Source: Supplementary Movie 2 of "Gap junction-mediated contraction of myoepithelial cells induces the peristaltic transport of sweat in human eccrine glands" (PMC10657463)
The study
The authors isolate eccrine glands from human surgical skin, stain them live and film them in 3D by confocal microscopy, to study the myoepithelial cells around the coiled secretory duct and their role in sweat transport.

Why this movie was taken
It is the drug-treated partner of a control movie with PBS alone. The gland sits in Ca2+/Mg2+-free PBS and receives 10 mM pilocarpine, a cholinergic agonist that mimics the nerve signal for sweating; time zero in the matching figure is the addition. Left: overlay of Acti-stain 488 (phalloidin, filamentous actin; yellow) and Hoechst 33342 (nuclei; light blue). Middle: actin. Right: nuclei. In the middle and right panels the starting image is green and the later one magenta; overlap looks white or grey. In the secretory duct, actin-rich spindle-shaped cells are myoepithelial, with elliptical nuclei; round nuclei belong to luminal cells. The clock appears to be min:s, from -20 s to 31:00; the figure states 30 s resolution, but clock and frame count suggest about 40 s. No scale given.

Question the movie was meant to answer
Do the actin structures and nuclei change position after pilocarpine, and if so, which, when and how much?

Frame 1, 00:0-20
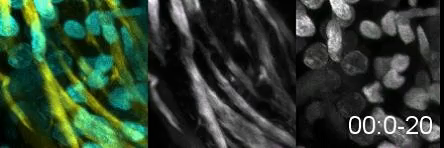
The secretory coil of a human sweat gland is a tube of luminal cells, which make the sweat, wrapped by spindle-shaped myoepithelial cells lying between them and the basement membrane. In the body, sympathetic nerves release acetylcholine onto muscarinic receptors. Luminal cells then secrete ions and water, while myoepithelial cells raise their Ca2+, activate myosin and pull on their actin bundles. Whether that pull expels sweat or mainly braces the tube against pressure has been debated.

Pilocarpine stands in for the nerve here. Because the bath lacks Ca2+, any contraction would probably depend largely on Ca2+ released from internal stores.

At 20 s before the drug, the gland is at its unstimulated baseline. Phalloidin shows myoepithelial cells packed with F-actin as long, roughly parallel strands running obliquely, some branching or converging, with dark gaps between them. This shared alignment suggests that shortening would pull along one main direction. An elongated nucleus sits within the thickest strand, marking it as myoepithelial, while fainter, round nuclei between strands are probably luminal cells lying deeper. The lobed nuclear cluster may simply be overlapping nuclei.

The comparison panels are essentially grey throughout, meaning actin and nuclei coincide with their starting positions. Resting tension cannot be judged from this frame.

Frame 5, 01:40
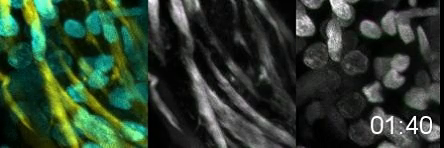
By 100 s after pilocarpine, the myoepithelial cells have not visibly shortened. Their actin strands keep the same course, branch points and spacing, and the dark gaps between them have not narrowed.

The only hint of movement is in the nuclei. From about 1:00, very thin mismatched fringes appear on several of them, including the lobed cluster, and persist at 1:40. The largest offset is only about 2% of a nuclear width, most nuclei and the actin strands share it, and no nuclei draw closer together. This fits slight drift of the whole tissue better than cells contracting.

In other work, a cholinergic agonist made isolated human sweat glands raise Ca2+ and contract persistently (PMC12061121), so a response remains possible. Pilocarpine may still be diffusing in, Ca2+ release may be building, or the cells may be gaining tension without shortening. These frames cannot separate those possibilities.

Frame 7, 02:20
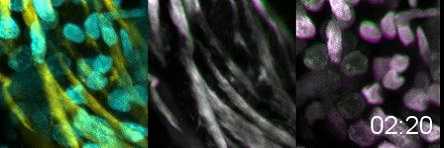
The gland now begins to move clearly, between 1:40 and 2:20, and the movement suggests that the myoepithelial layer is starting to pull. The upper oval nucleus shifts toward the lobed cluster by roughly a fifth of its short width, and its neighbours follow by somewhat less. The cluster moves less than half as far, partly sideways toward the thick strand. The large, faint, probably luminal nuclei move about half as far as the oval one, so luminal and myoepithelial cells are carried together.

The distance between oval nucleus and cluster has already shrunk by about 4%. Tissue along the strands has drawn closer, which simple drift would not do, although bending or tilting of the tube could.

Most actin still overlaps its starting position, but this does not rule out shortening: a strand sliding along its own length leaves little mismatch. At the upper outer edge, actin has shifted inward.

Elongated and oval nuclei have brightened by a tenth to a fifth while the faint ones have dimmed slightly, so the tube may also have shifted in depth.

A delay of about two minutes would fit pilocarpine diffusing in and Ca2+ release building gradually, though neither is measured here.

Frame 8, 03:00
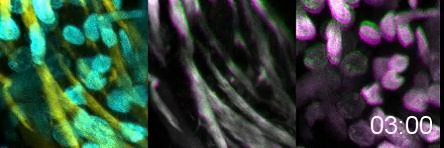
The gland keeps moving the same way, so the response looks like a slow pull rather than a brief twitch. The upper oval nucleus is now offset by about a third of its short width, and its neighbours and the elongated nucleus in the thick strand have also moved further. They keep their shapes, so they are probably being carried by surrounding cells and cytoskeleton rather than squeezed.

The faint, probably luminal nuclei beside the thick strand have moved too, the nearest almost as far as the strand's own nucleus. Displacement falls off along the strands, from the upper nuclei to the lower ones, rather than separating luminal from myoepithelial cells. The tissue is therefore being compressed along its length, by 3 to 6% between several pairs of nuclei and about 9% between oval nucleus and lobed cluster. The cluster itself has slid sideways toward the thick strand by about an eighth of a lobe width. Longitudinal contraction of the wrapping myoepithelial cells would do this, though tilting of the tube could also bring nuclei closer in projection.

Actin at the upper outer edge has moved further inward, while the central strands keep their layout with only thin side mismatches. Individual shortening therefore remains unproven. Elongated and oval nuclei are brighter still, from a depth shift or perhaps continued Hoechst uptake.

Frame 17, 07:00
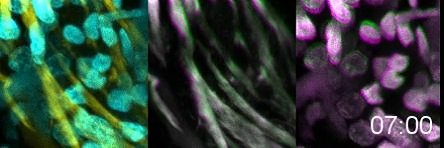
The gland reaches its greatest displacement at about 4:20 and is already slackening by 7:00, so the response looks like a fast pull followed by slow relaxation. The upper oval nucleus peaks at nearly two fifths of its short width, then gives back about a fifth of that offset, and its neighbours a quarter or more. The lobed cluster stays displaced sideways toward the thick strand throughout and eases only slightly. Most of the pull was complete within about 80 s of its onset.

Pilocarpine is presumably still bound, yet myoepithelial tension may already be falling, or the tube may have tilted and be settling back.

After the elongated nuclei stop brightening at about 5:00, signal in the Hoechst channel keeps building deeper in the tube: the round, probably luminal nuclei gain about a fifth over baseline, and a diffuse glow among them rises to nearly twice its starting level. Deeper tissue may have moved into the focal plane, or dye may be reaching luminal cells or lumen; this movie cannot tell which.

Actin strands keep their layout, with thin sideways offsets, but several are dimmer than at the start, especially toward the outer side. Bleaching or a depth change explains this more simply than filament loss.

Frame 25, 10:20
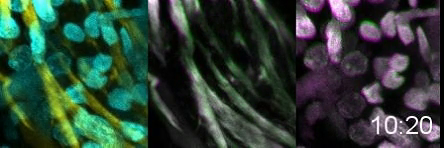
The gland keeps relaxing, slowly and as a whole. Over these three minutes the upper oval nucleus gives back more than two fifths of the offset it still had, and by 10:20 it has lost more than half of its peak displacement. Its neighbours, the nucleus in the thick strand, the luminal nuclei and the lobed cluster all return by similar proportions, the cluster by sliding back sideways. The distance between cluster and oval nucleus, 10% short at 7:00, is now about 6% short. This return is far slower than the original displacement and remains incomplete.

That pattern fits elastic recoil as myoepithelial tension falls. Internal Ca2+ stores may be running down and myosin losing activity even though pilocarpine is presumably still present; receptor desensitisation would look similar. In other work, though, isolated glands stayed contracted under a cholinergic agonist (PMC12061121), so relaxation with drug present is not inevitable. Slow settling of a tilted tube also remains possible.

The strands keep their layout, so lengthening of individual cells cannot be shown. Actin toward the outer side keeps dimming while the tissue returns, which favours bleaching over a depth change.

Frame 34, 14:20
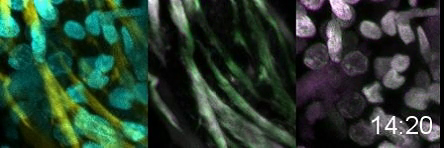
The gland has now relaxed almost back to its pre-drug layout, so the displacement was reversible. The upper oval nucleus creeps back smoothly, without steps, and now nearly overlaps its starting position, as do its neighbours and the lobed cluster; the nucleus in the thick strand and the round luminal nuclei lag slightly. A pull largely built within about 80 s has thus taken some ten minutes to unwind, which fits stretched matrix and cells recoiling as myoepithelial tension fades.

The oval nucleus returns at a nearly constant rate and has not slowed as it nears its start, unlike a simple spring coming to rest. Fading tension may set the pace, or a slow creep of the tissue may be adding to the recoil. Reversible tilting also remains possible. Without washout, store depletion or receptor desensitisation remain likely causes, untested here.

The elongated and oval nuclei have also lost most of their extra brightness. Continued Hoechst uptake now looks less likely for them than a reversing depth shift, though bleaching could contribute.

Myoepithelial strands keep their course, but outer actin is dimmer still despite the tissue's return, which again favours bleaching; some filament loss cannot be excluded.

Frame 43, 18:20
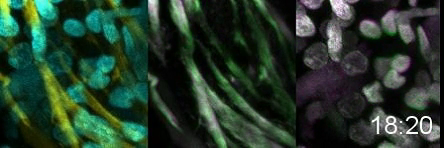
The gland does not stop at its pre-drug layout: the upper oval nucleus and one close neighbour continue past it, in the opposite direction to the first pull. From about 16:20, and more clearly by 17:00 to 18:20, these two lie slightly farther outward than at the start, by just under a tenth of a nuclear width. The lobed cluster shifts the other way, away from them, so the distance between oval nucleus and cluster is now about 4% greater than before the drug. The nucleus in the thick strand and the round luminal nuclei stay aligned.

This is therefore not a simple reversal of the pull, and because the nuclei are separating, uniform drift cannot explain it. The region between them is opening while the thick strand beside it holds still. Myoepithelial cells there may be losing some of the tone they had before the drug. Alternatively, accumulated fluid could be stretching the tissue, or the Ca2+-free bath could be weakening cell junctions.

The strands keep their layout, and outer actin remains dim, so individual cell lengthening is still unshown.

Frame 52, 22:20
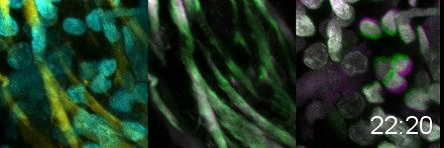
The tissue is now moving unevenly. The lobed cluster steps abruptly between 20:20 and 21:00, toward the outer side and away from the upper oval nucleus. It has moved roughly a fifth of a lobe width by 22:20, most of it in that one step. A broad nucleus next to the cluster and small actin spots beside it jump with it, so a patch of tissue has moved, not the cluster alone. The oval nucleus edges a little farther the opposite way and turns slightly, while the thick-strand nucleus and luminal nuclei stay aligned. The gap between cluster and oval nucleus is now about 15% wider than before the drug.

Whole-gland drift cannot explain such a local step. The patch may have slipped after an attachment gave way, perhaps because Ca2+-free bath weakens cadherin junctions, or a small local contraction may have pulled it. The cluster's waist also looks narrower by 22:20, so its nuclei may be separating or rotating through the focal plane.

The main myoepithelial strands keep their layout. A second coordinated pull is therefore not evident.

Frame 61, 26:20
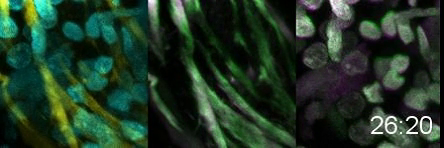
The outer tissue snaps back between 23:40 and 24:20, finishing by about 25:00: the upper oval nucleus and its neighbours move inward while the lobed cluster moves toward them, closing the gap that had opened. The cluster returns almost to its pre-drug position. The oval nucleus, which had turned slightly while the gap was open, swings back to about its original tilt. It passes its own starting position and settles about a tenth of its width inward, the same direction as the first pull but with a much smaller offset. The layout then stays nearly still to 26:20.

Because the cluster's shift reversed, permanent failure of an attachment now looks less likely. The linking tissue probably switched between two positions, through a brief renewed myoepithelial pull, release of a snagged fold, or a small tilt. A large, probably luminal nucleus beside the thick strand gains signal in its interior during the snap while keeping its place, which suggests that depth changed a little too. A faint actin-positive streak between the cluster's lobes, already present before the gap opened, still marks them as probably separate nuclei.

The thick-strand nucleus stays aligned and the main myoepithelial strands keep their layout, so a second coordinated contraction remains unproven. Outer actin is still dim.

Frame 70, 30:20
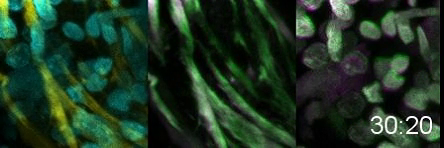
The gland is holding its late position, with no new pull, recoil or switch over these four minutes. The upper oval nucleus and its neighbours keep their small inward offset, while the lobed cluster creeps slightly further from its start, to about an eighth of a lobe width. The thick-strand nucleus stays nearly aligned. The late snap therefore led to a stable layout, and no repeating contraction cycle is evident; the slow creep is the size of ordinary settling.

The large, probably luminal nucleus beside the thick strand keeps the brighter interior it gained with the snap, without gaining more. A lasting slight change of depth explains this more simply than a cell response. Neighbouring nuclei continue to dim, consistent with bleaching.

Myoepithelial actin strands still run and branch as they did before the drug. Across the movie, the best candidate for a pilocarpine response remains the early pull and its slow reversal. It drew nuclei together by several per cent along the strands, displacing none by as much as half its width, and shortening of any single strand was not demonstrable.

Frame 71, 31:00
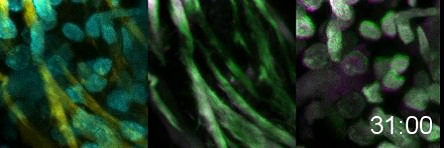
The gland ends the recording essentially at rest. Over these last 40 s most nuclei make one tiny move in the same direction, at most about 4% of a nuclear width, while the distances between them hardly change. That looks like the whole tissue settling, so 31 minutes with pilocarpine leaves no visible ongoing contraction.

The upper oval nucleus and both lobes of the cluster now carry small mismatches on matching sides, each little more than a tenth of a nuclear width, while the thick-strand nucleus stays nearly aligned. The outer tissue has therefore finished slightly displaced in one direction, more like residual settling or tilt than cells still drawing together.

Myoepithelial actin keeps its course and branching. All strands are dimmer than at baseline, the outer ones most, probably largely from bleaching. Pilocarpine thus left no large or lasting rearrangement here. Any tension the cells still hold may be bracing the duct, but displacement alone cannot show tension.

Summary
In the sweat gland's secretory coil, myoepithelial cells wrap fluid-secreting luminal cells in actin-rich strands running along the tube (PMC5479532). Cholinergic signals raise Ca2+ and activate myosin, so these strands can pull on or brace the tube.

After pilocarpine, little moved until about 1:40. The upper nuclei then shifted inward, mostly by 3:00, with luminal and myoepithelial nuclei carried together, and the tissue was compressed by several per cent along the strands. Displacement peaked at about 4:20, then declined steadily, reaching nearly the starting layout by 14:20 with the drug presumably still present. This fits a modest, transient myoepithelial pull, though tube tilt or depth change could contribute.

From about 16:20 the oval nucleus and a neighbour passed slightly outward while a lobed nuclear cluster moved the other way. The cluster and adjoining tissue stepped away between 20:20 and 21:00, and the gap closed abruptly between 23:40 and 25:00. The tissue then stayed nearly still to 31:00. The main strands kept their course and branching throughout, so shortening of individual myoepithelial cells was never demonstrated.

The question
Largely answered: both nuclei and actin change position after pilocarpine, modestly and unevenly. At the 4:20 peak the upper oval nucleus is offset by nearly two fifths of its short width, and the thick-strand and faint luminal nuclei by about half as much. The lobed cluster slides mainly sideways, by about a seventh of a lobe width. The distance from oval nucleus to cluster shrinks by 11%, and other pairs along the strands by about 3 to 7%. At 14:20 nearly all overlap their start. At 22:20 the cluster is offset by about a quarter of a lobe width, and only small mismatches remain at 31:00.

Actin moves less visibly: the outer edge shifts inward and strands show thin side fringes, but sliding along a strand would be hard to see. In the PBS partner, nuclei and strands drift slowly and nearly together, without this rapid drawing-together or brightening of nuclei. Pilocarpine, or its addition, is thus the likely cause of the early movement. The study's atropine movie also shows only small shared shifts, while its pilocarpine counterpart shows large converging ones, supporting a muscarinic pull. One gland per movie, without depth data, cannot exclude tilt.

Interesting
The early displacement reverses without visible washout. Lack of bath Ca2+ need not be the reason: in the study's movie with divalent ions, displacement also peaks and slowly declines, and the authors report no significant difference in its size between the media. Fading Ca2+ signals or receptor desensitisation could end the pull; confidence is low. Combine a myosin inhibitor with Ca2+ imaging.

Between about 16:20 and 25:00, the cluster and upper nuclei separate by up to 16% and then come together, while the thick-strand nucleus stays aligned. Fluid could have locally distended the tissue and then escaped, or a small region could have relaxed and pulled again. The uneven movement is clear, its cause a guess. Faster 3D imaging with a luminal tracer and repeated glands would help.

Two signal changes need care. Actin dims by about half, most in the outer strands; it also fades steadily in PBS, by about a quarter, so bleaching explains much of it, but the unevenness leaves room for depth or filament turnover. Hoechst-channel signal rises first in the strand nuclei, then as a diffuse glow among the luminal cells until about 7:40. Depth change, dye entry or luminal content could each do this; a full depth stack would tell.

